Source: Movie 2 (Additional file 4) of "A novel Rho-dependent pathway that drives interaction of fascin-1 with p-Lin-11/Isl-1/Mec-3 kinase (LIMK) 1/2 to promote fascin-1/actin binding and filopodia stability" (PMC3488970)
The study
The authors ask whether the small GTPase Rho and the kinases downstream of it affect how fascin-1 associates with actin. They use mouse C2C12 myoblasts and human SW480 colon carcinoma cells on matrix-coated surfaces, with inhibitors, FRET/FLIM imaging and live confocal filming.

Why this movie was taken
It is the control, without the Rho kinase inhibitor Y27632, for a matching movie of a treated cell. A live SW480 cell on laminin transiently expresses GFP-fascin-1 and mRFP-lifeact, a small peptide that binds F-actin. Top left: whole cell, both channels merged (fascin appears green, lifeact magenta, overlap whitish; colours judged from the frames). The boxed 25 × 25 µm region is enlarged in the other panels: merge (top right), GFP-fascin alone (bottom left), RFP-lifeact alone (bottom right). One frame every 2 s; the printed clock (min:s) runs from 00:00 to 03:48. The thin protrusions at the cell edge are filopodia.

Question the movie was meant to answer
Where are fascin-1 and F-actin in the filopodia of an untreated cell, and how do individual filopodia behave over time?

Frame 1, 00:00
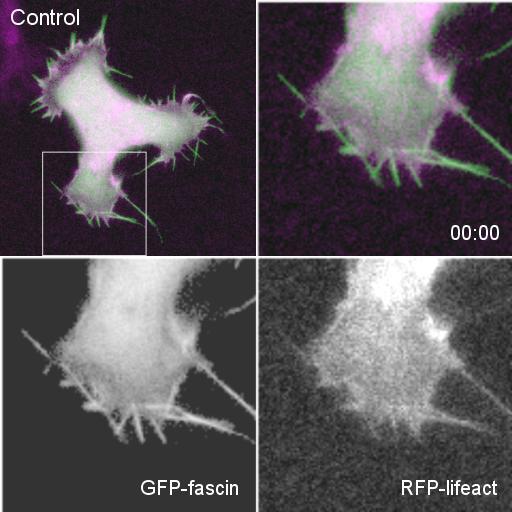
This SW480 carcinoma cell is spread on laminin with three protruding lobes, each fringed with filopodia. In a filopodium, parallel actin filaments grow by adding subunits at the tip, while fascin-1 crosslinks them into a bundle stiff enough to push out the membrane. From other work, fascin exchanges on and off the bundle within seconds, and PKC phosphorylation of its N-terminal actin-binding site inhibits bundling. A filopodium's length reflects tip assembly against retrograde flow and disassembly. The study asks whether Rho and its kinases also tune fascin's hold on actin; this untreated cell, with Rho kinase active, sets the baseline.

At the start, fascin already lines essentially the whole visible shaft of the filopodia, from stubs projecting only 1–2 µm to one that runs beyond the 25 µm box. Some bundles continue back into the lamella as roots, so they are probably anchored in its actin network. Lifeact marks F-actin in the same longer shafts, but faintly, and is brightest in the cell body and at a patch near the base of the longest filopodium. Both probes also fill the thick cell body, where soluble fascin and unbound lifeact probably contribute, so brightness there does not measure bundling. Whether these filopodia are growing, stable or retracting cannot be told from one frame.

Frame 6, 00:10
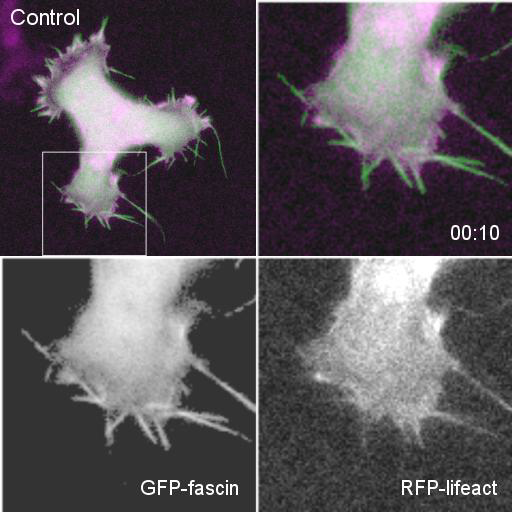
The filopodia are already behaving individually: some push out and pivot, while others hold still. Along the lower edge of the enlarged lobe, one tip advances about 0.7 µm, roughly 4 µm/min, a pace consistent with subunits adding at the tip faster than retrograde flow draws the bundle back. Its neighbours tilt sideways as they lengthen slightly, and the tip of the filopodium pointing out from the lobe's left flank barely moves. What looked like one thick bundle at the lower right resolves into two diverging shafts, so two filopodia probably lay side by side. Fascin lines the moving and the still ones alike, which suggests that bundling persists during both growth and pivoting.

On the right-hand lobe, a filopodium roughly 14 µm long comes into view within seconds. That is too fast for ordinary polymerisation, so an existing curved filopodium has more likely swung down or unfurled into the focal plane. A lifeact spot at the left edge is new, perhaps local actin assembly.

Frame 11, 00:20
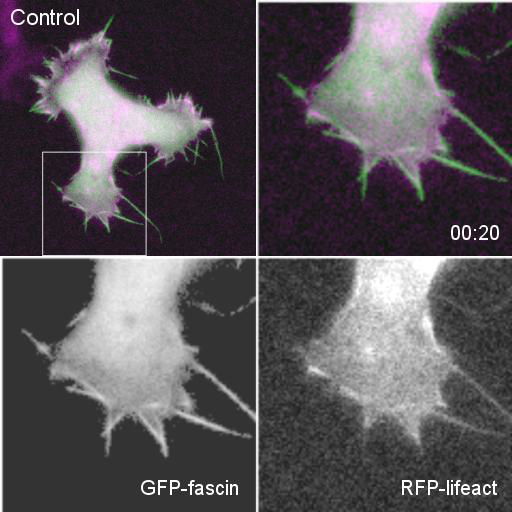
Two neighbouring filopodia on the enlarged lobe are now coming together sideways. On the lower edge they draw together over several seconds until their tips meet, leaving a lifeact-filled wedge at their base. Pivoting probably brings the shafts into contact, and membrane tension or adhesion between them could then hold them together. Whether fascin crosslinks the two actin cores into one bundle cannot be resolved. Fascin continues to line them to their tips, while the joined tip advances about 0.7 µm, so extension has not stopped.

The splayed pair at the lower right ends differently: the upper shaft, about 5 µm long, is gone within 2 s, while its partner keeps its position and angle. A short hooked, fascin-lined stub then stands above its root. That is too fast for ordinary depolymerisation, so the shaft probably folded back or left the focal plane.

The actin-rich patch on the right flank flattens into a thin band along a smooth concave edge, as expected if it was a ruffle collapsing back. The lifeact spot at the left corner persists and lengthens into a streak along the edge, so it was a real F-actin structure.

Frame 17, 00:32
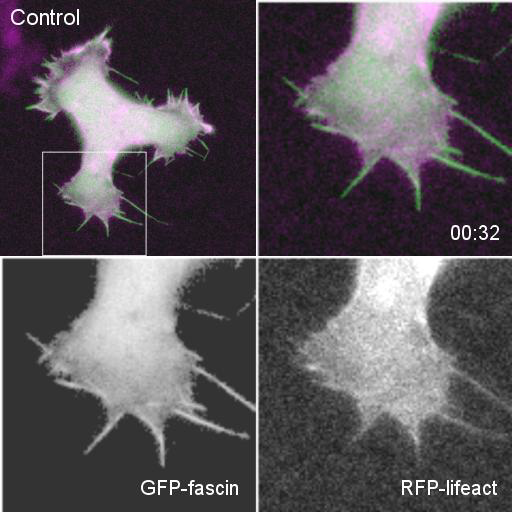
The filopodia now separate two kinds of movement: steady tip growth and abrupt swings of the whole shaft. On the enlarged lobe's lower edge, the filopodium with the joined tips lengthens continuously by about 1 µm, roughly 5 µm/min, fitting assembly at the tip. Its wedge narrows toward a single shaft, so the joining persists. Its left neighbour was kinked. It swings outward mostly within 4 s, ends straight and in line with its root, then lengthens steadily at about 5 µm/min. The swing looks like a stiff, fascin-lined bundle springing straight after its tip came free, though flow at its root could also turn it.

A short shaft lengthens beside the lower-right filopodium, growing from the hooked stub left there.

On the right lobe, the long filopodium, about 14 µm, blurs and vanishes within about 4 s, too fast for ordinary depolymerisation. In its place the lobe's tip swells into a blunt knob bright with F-actin, which suggests that the shaft folded back against the lobe, although loss of focus is possible. The left-corner lifeact streak fades, and the lamella there spreads along the outward-pointing filopodium, whose tip stays where it was.

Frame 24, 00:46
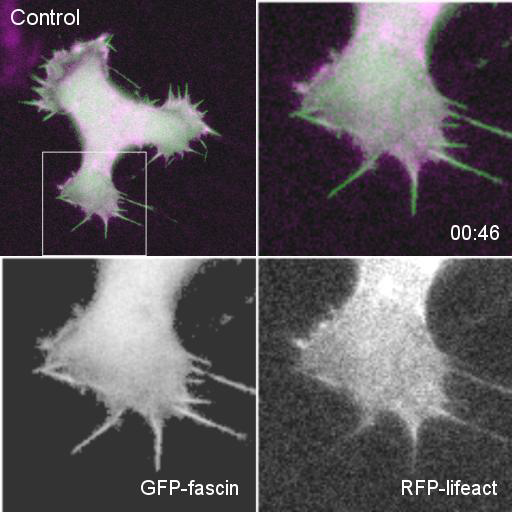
The lobe is renewing its filopodia: new ones form while others lengthen, pivot or collapse. On the right flank, short fascin-lined shafts lengthen or appear between the established filopodia, so fascin loads onto bundles while they are still only about 1 µm long. On the lower edge, the left filopodium keeps extending, by about 1 µm or 4 µm/min, and tilts outward, while its joined-tip neighbour slows to about 2 µm/min. Tip assembly is therefore probably set separately in each filopodium.

At the left corner, the outward-pointing filopodium frays and collapses within about 6 s after 00:40, and a bright lifeact spot forms where it stood. Roughly 2 µm is lost in that time, faster than the steady growth and shortening seen elsewhere, so the shaft probably folded into the edge rather than being drawn in by retrograde flow alone. Just below, a separate fascin-rich bundle lying along the edge straightens, reaches the corner and begins to project past it.

The long right-hand filopodium pivots toward the cell's neck. The shaft beside the neck swings, then breaks into faint patches, more likely leaving focus than disassembling. On the right lobe, the F-actin-bright tip now carries a fascin-lined spike.

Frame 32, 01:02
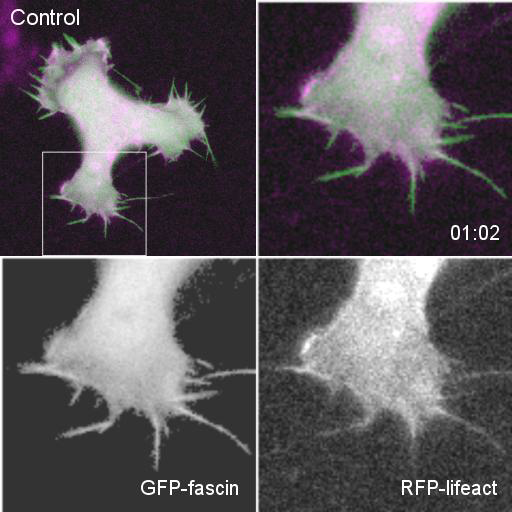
The filopodia keep pivoting and bending while growth is confined to a few of them. At the left corner, the bundle that lay along the edge now projects past it as a new filopodium, its tip advancing about 1.5 µm, mostly by 00:56. Fascin lines it, and lifeact brightens along its shaft, so tip assembly has probably outpaced retrograde flow, although sliding or straightening of the bundle could contribute. The neighbouring filopodium that collapsed just above does not return. In its place the lifeact spot spreads into a crescent along a smooth, rounding edge, where fascin is dimmer than in the nearby lamella. This is probably a branched-actin ruffle, and it suggests that fascin favours parallel bundles rather than F-actin in general.

The long right-hand filopodium swings toward the neck between 00:48 and 00:52 and stays gently curved. The lower-left one tilts outward, kinking at its base, and the lower-right one bends late, so fascin-lined bundles are flexible. The central tip holds still.

The right-lobe spike gains about 8 µm between 00:50 and 00:52, returning to about 14 µm, the length of the filopodium that vanished there earlier, then swings downward. No assembly is that fast, so the same bundle probably stayed folded at the lobe's tip and sprang out again, though refocusing is possible.

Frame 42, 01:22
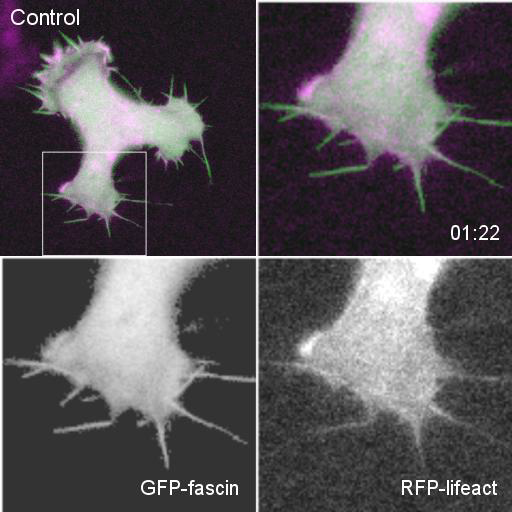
The filopodia remain mobile around their roots, and one pair is brought into contact. On the right flank, a short shaft swings toward the neck while the long filopodium swings down, mostly between 01:06 and 01:08; by 01:16 the short shaft's tip meets the long one, and they stay touching through 01:22. Adhesion could hold them, but fusion of their actin cores is unresolved.

The left-corner filopodium advances another 1.2–1.5 µm, roughly 4 µm/min, consistent with continued tip assembly; a second fascin-lined shaft now splays from it. Two short shafts below also lengthen or appear. The kinked lower-left filopodium straightens with little net growth, again suggesting elastic recoil of its bundle.

The shaft beside the neck repeatedly brightens and fades within seconds, supporting movement through focus rather than fascin loss. The lifeact crescent thickens into a compact, fascin-poor patch, consistent with a folding ruffle. The right-lobe spike gains about 4 µm, probably partly by unfurling.

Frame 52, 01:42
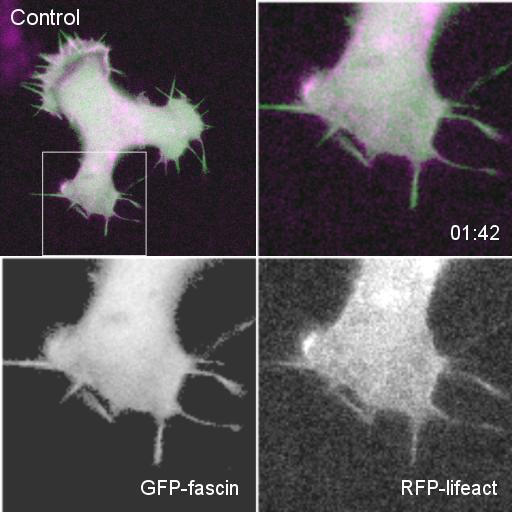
Several filopodia now bend and fold back toward the cell while one keeps extending. On the lower edge, the left filopodium, formerly straight, blurs and thickens from 01:28, then swings about its kinked base, mostly between 01:32 and 01:36, to lie beside the lobe. Fascin and lifeact still line it, so the bundle has turned without coming apart. Forces at its root may have turned it after its tip detached; in other cells, twist of the actin core also makes filopodia sweep, bend and coil (PMC8960877).

The long right-hand filopodium drops from roughly 13 to 6 µm of visible shaft, curving and ending in a broad tip, as does the right-lobe spike. That is too fast for ordinary depolymerisation, so folding, coiling or loss of focus is likelier. The shaft beside the neck reappears fully by 01:26, now spanning the gap between the two lobes.

The oblique short shaft disappears by 01:24, so the contact I described was brief. At the left corner, the splayed shafts close together and the filopodium gains about 3 µm, perhaps by assembly plus straightening. The lifeact patch persists on a rounding swelling, where fascin has now risen to the level of the surrounding lobe. The swelling has probably thickened, so the patch no longer separates fascin from F-actin cleanly.

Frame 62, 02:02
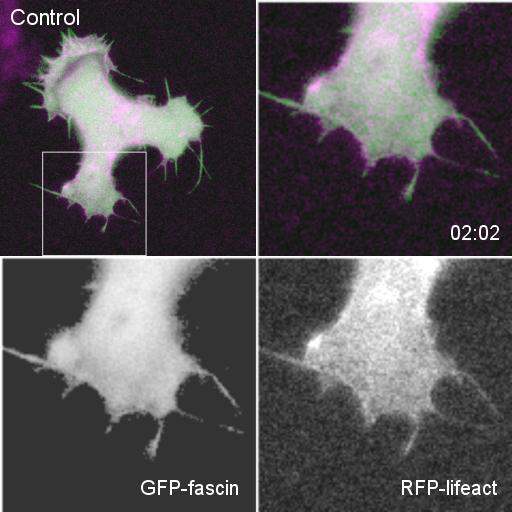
The enlarged lobe is now taking a folded filopodium back into its edge, while others pivot or shorten. The filopodium that had swung in beside the lobe closes its gap with the lamella between 01:42 and 01:48 and is no longer distinct; by 01:56 smooth concave edges run between a few pointed spikes. The lamella probably merged with the shaft, and membrane tension between anchored points would explain the arcs. Whether its bundle dismantled or joined the lamellar actin is unresolved. In other cells, sideways-moving filopodia have also been seen to travel toward the cell body and disappear there (PMC2910478).

The central filopodium, which had been holding its length, tilts and loses about 0.5 µm, roughly 1.5 µm/min, slow enough for retrograde flow to be outpacing tip assembly. Fascin stays along it, with a swollen tip that lifeact does not clearly share, perhaps a curled end, which would itself shorten the shaft, or pooled soluble fascin.

The long right-hand filopodium straightens and swings downward, losing its broad tip, which supports folding rather than disassembly earlier. The right lobe's blunt-tipped spike likewise runs out again into a long, curved shaft within about 4 s. The left-corner filopodium pivots with little length change. The neck shaft fades, probably leaving focus.

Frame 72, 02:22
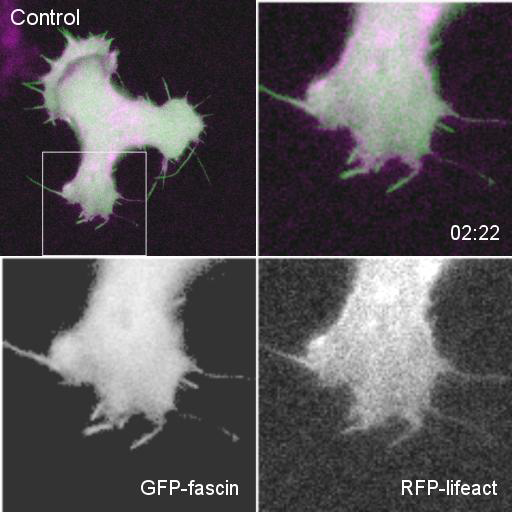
The lower edge is replacing lost filopodia, while established ones tilt or are drawn across to another lobe. The left-hand spike lengthens steadily from about 1.5 to 3.3 µm, roughly 5–6 µm/min, as expected for tip assembly, while pivoting outward. Fascin fills its whole shaft, and shorter shafts appear beside it. Some of its actin may come from the filopodium folded in earlier, but this is unproven.

The central filopodium tilts the same way with little change in length, so flow in the shared lamella may be turning both roots. It loses its swollen tip by 02:12, favouring a temporary curl or local pooling.

The long right-hand filopodium swings outward within 4 s. At 02:08 its curved end appears to meet a filopodium from the right lobe. It then drops away, reaches across again by 02:18, and at 02:22 the two lie nearly end to end. They may adhere, but contact in depth is unresolved. Below its root, a fascin-rich shaft about 1.5 µm long emerges.

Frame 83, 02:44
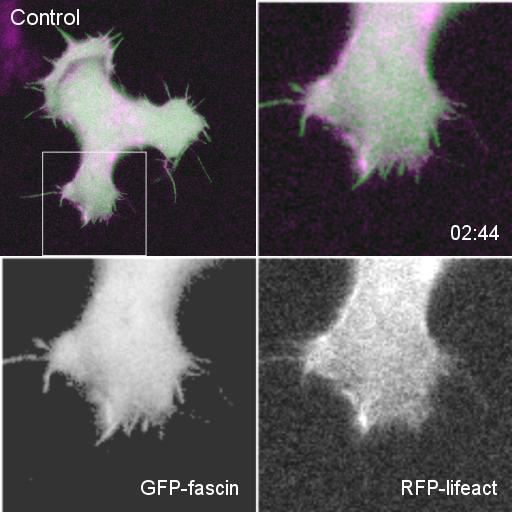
The lobe takes its swept-over filopodia back into the edge and replaces them with a comb of short ones. The central filopodium swings until it lies along the lower edge by 02:26–02:28, then bends toward its left neighbour. By 02:32 it is no longer distinct and the lamella has filled in around it, so this repeats the earlier fold-and-merge. Fascin still lines the shaft as it bends, so bundling probably persists until the lamella reaches it. F-actin then concentrates where the shafts gathered, forming a lasting lifeact spot at the base of a fascin-lined spike. This may be compacted old bundles or new assembly.

From about 02:32 a new fascin-rich filopodium emerges below the left corner, its tip advancing roughly 6 µm/min, consistent with tip assembly. The long one there pivots toward horizontal.

The long right-hand filopodium and its partner from the right lobe stay end to end, forming one continuous arc between the lobes until about 02:30. They had been aligned for some 12 s by then, long enough that their tips may have adhered. By 02:32 they part: the right lobe's shaft hangs free and swings away, while this lobe's fades to short shafts, too fast for ordinary depolymerisation.

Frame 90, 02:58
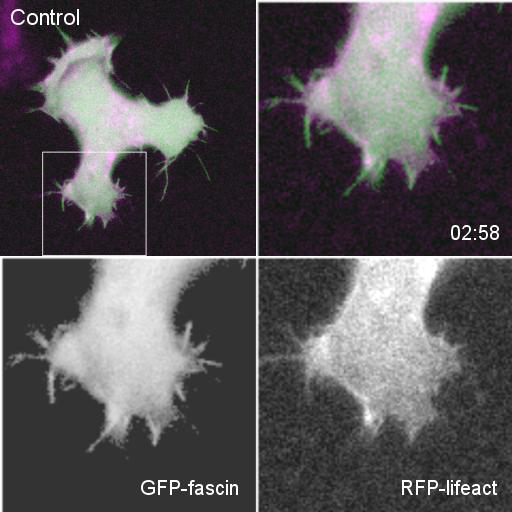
The lower edge draws its comb of short filopodia together into two pointed clusters, mostly between 02:48 and 02:54, leaving a smooth concave notch between them. F-actin fills both tapering bases and fascin lines the projecting tips, so the roots have probably slid together in the lamella while membrane tension shaped the arc; some shafts may instead have been absorbed. The lifeact spot persists but becomes less compact, and the spike there tilts outward and lengthens by about 1 µm.

The right flank bulges slightly and fans out fascin-lined shafts. One, nearly 2 µm long, appears pointing toward the neck within about 6 s, probably by unfolding or refocusing rather than assembly alone.

Below the left corner, the new filopodium gains roughly 1 µm while pivoting, about 4–5 µm/min, so tip assembly probably continues. Its long neighbour loses about 6 µm of visible shaft, too fast for ordinary depolymerisation, and its tip looks kinked, suggesting folding. The right lobe's curved filopodium swings toward this lobe.

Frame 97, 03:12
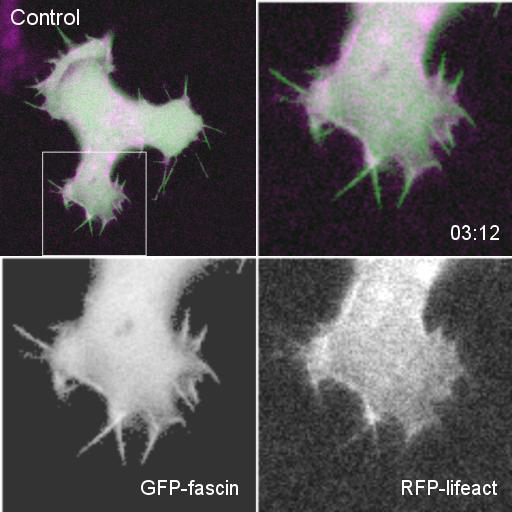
The lower-edge clusters are now sending out long, straight filopodia while the left corner folds one back. The left shaft extends about 1 µm, roughly 4–5 µm/min, as expected for tip assembly. Beside it, a diffuse fascin haze sharpens into a second straight shaft between 03:04 and 03:08, more likely an existing bundle straightening or entering focus than one built that quickly. Both diverge from the persistent lifeact spot, which suggests that compacted F-actin there anchors separate bundles. The right cluster's filopodium gains nearly 2 µm, probably by assembly plus straightening. Fascin fills all three shafts, whereas lifeact is faint beyond their bases.

Below the left corner, the recently growing filopodium curls from about 03:04 into a hooked stub that membrane partly closes over, so extension gives way to folding within seconds. Above it, another shaft projects abruptly by 03:04, then changes little, which fits unfolding; the horizontal one fades to patches. On the right flank, shafts swing downward as thin lamella fills between them.

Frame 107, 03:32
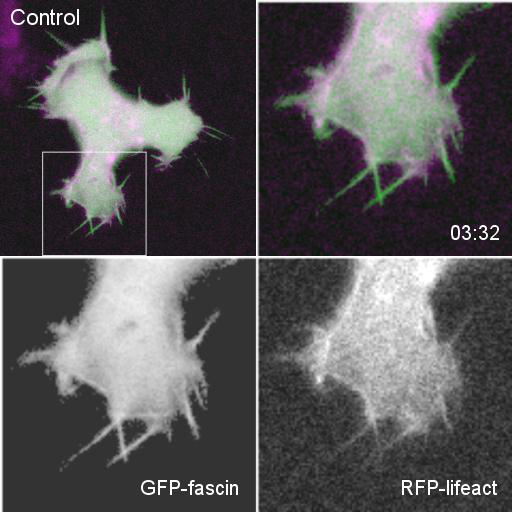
The lower-edge filopodia keep extending while another on the right flank is folded into the cell. The left shaft gains about 2 µm, roughly 6 µm/min, as expected for tip assembly. The middle one holds its length, so even filopodia sharing a root region assemble independently. The right cluster's filopodium lengthens and pivots; its tip meets the middle shaft at 03:26, then passes across it by 03:32, so touching does not necessarily lock bundles together.

On the right flank, the shaft nearest the neck swings against the margin by 03:26 and becomes engulfed. Fascin still outlines it there, and a lifeact streak marks the spot at 03:32. This favours the bundle initially surviving inside the lamella, the question left open by earlier merges. Its neighbour straightens outward, and below, two converging shafts give way to one long one, perhaps by zippering.

The long left-corner filopodium folds between 03:16 and 03:22 into a blurred, thicker process. The right lobe's long lower shafts collapse to a clump by 03:26, too fast for ordinary depolymerisation.

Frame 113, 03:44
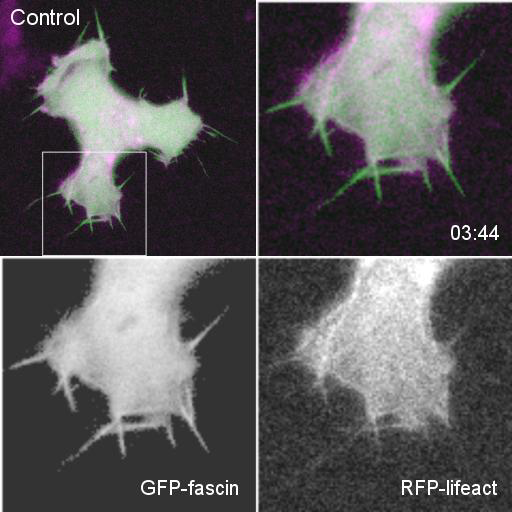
The lower-edge filopodia are now being swept across one another while a sheet of lamella spreads at the left corner. The right cluster's filopodium, which had crossed the middle shaft near its tip, keeps pivoting until it lies across that shaft's base and meets the left filopodium, bridging a narrow gap along the edge. Fascin lines this bridge, so the bundle turns intact, probably driven by forces at its root; adhesion to the left shaft is unproven. The middle shaft holds its length, while the neck-pointing filopodium gains about 1 µm, roughly 5 µm/min, consistent with tip assembly. The lower-right filopodium advances faster, about 1.6 µm or 8 µm/min, as it tilts outward, so straightening or forward sliding of its bundle may add to assembly.

At the left corner, lifeact brightens along the spreading margin without matching fascin, as expected for branched actin. The blurred filopodium there sharpens and straightens by 03:34. Below it, the hooked stub gives way to a fascin-lined shaft, mostly after 03:38, suggesting that its folded bundle survived and sprang out, though refocusing is possible.

On the right flank, short shafts swing against the edge as lamella fills between them. The engulfed bundle's lifeact streak is no longer distinct, so it may be dispersing.

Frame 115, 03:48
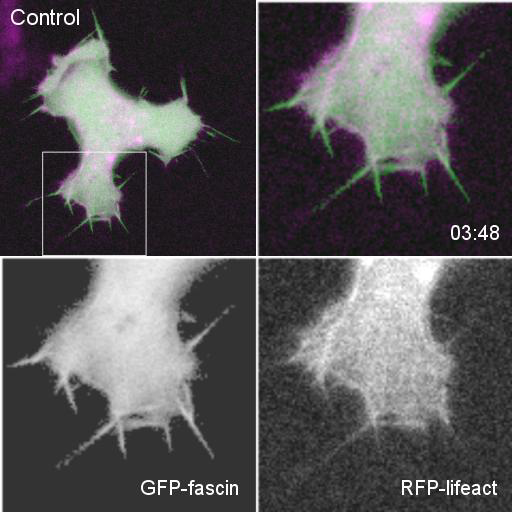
The lower edge is drawing its side-to-side bridge back in, while the filopodia around it persist. The bridging shaft no longer runs into the left filopodium: by 03:48 it ends near the middle shaft's base, and the left one runs straight to its root. The two filopodia therefore touched without lasting fusion. The gap behind the bridge narrows and both fascin and lifeact line it, so an intact bundle is probably being folded into the lamella as before.

The lower-right and neck-pointing filopodia each project about 0.5 µm farther, probably tip assembly plus straightening, since 4 s is too brief for a reliable rate. A short fascin-rich shaft appears near the neck within seconds, more likely swinging into focus than newly built.

As the baseline ends, fascin still lines the filopodia through growth, bending and folding, while lifeact labels those shafts faintly. Individual filopodia turn over, but the cell keeps its fringe.

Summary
This SW480 cell keeps a fringe of filopodia by continually replacing and reshaping individual ones. Fascin crosslinks each filopodium's parallel actin filaments into a stiff but flexible bundle. Length probably reflects tip assembly against retrograde flow, while forces at the root and on the membrane, and perhaps twist of the actin core as in other cells (PMC8960877), turn and bend the shaft. Steady extension at about 4–6 µm/min fits assembly, as on the lower edge around 00:32, 02:22 and 03:32; one right-flank filopodium advanced at about 8 µm/min near 03:40. Swings and length changes within seconds more likely reflect folding, unfurling or loss of focus. On the right lobe, a filopodium of about 14 µm vanished by 00:28, and one of the same length sprang from that place between 00:50 and 00:52.

At the left corner, one filopodium collapsed after 00:40 into a lifeact-rich, fascin-poor crescent, probably a branched-actin ruffle, while a bundle beside it extended. Between 01:28 and 02:02 one lower filopodium folded against the lobe and was no longer distinct; the central one followed by 02:32. Short replacements gathered into two clusters by 02:58, then gave rise to long shafts. By 03:48 a fascin-lined bundle lay along the lower edge, apparently being folded in. Fascin remained on filopodia through growth, pivoting and bending.

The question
The movie answers the localisation question clearly at this resolution: fascin lines essentially the whole visible shaft, including stubs about 1 µm long, and sometimes continues into lamellar roots (00:00, 00:46, 03:48). F-actin, reported by lifeact, follows the same shafts but faintly, and is strongest in bases, ruffles and the cell body. Without a membrane marker, a fascin-free tip would go unseen.

It answers the behaviour question partly. Filopodia extend, pivot, bend, meet and part, and fold into the edge, and neighbours act independently (01:42–02:02, 02:22–02:32, 03:12–03:48). Movement through focus prevents reliable lifetimes and retraction rates. Fascin exchange is not measured, and any Rho kinase effect needs the matching Y27632 movie.

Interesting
1. Filopodia fold sideways and become absorbed by the lamella (01:42–02:02, 02:26–02:32). Their bundles could seed lamellar actin or later filopodia. Folding is well supported; reuse is a guess, though fascin still outlined an engulfed shaft at 03:26. Photoactivated actin and fascin in single shafts, followed by fast 3D imaging, would show their fate.

2. The left-corner lifeact crescent was dimmer in fascin than the lobe around it (00:50–01:22), so fascin may be excluded from branched networks. By 01:42 fascin there matched the lobe, probably because the corner had thickened, so I am only moderately sure. Ratio imaging against a soluble fluorescent protein, an Arp2/3 marker and CK-666 treatment would test this.

3. Lifeact falls relative to fascin toward the tip of some shafts, by about half in the central one at 00:46, but not in others, such as the lower-right one at that time or the left one at 03:48. Bundle tapering, tilt through the focal plane or fascin limiting lifeact access could each contribute, and the cause is uncertain. Phalloidin staining, swapped fluorophores and electron microscopy of the same filopodia would separate these explanations.

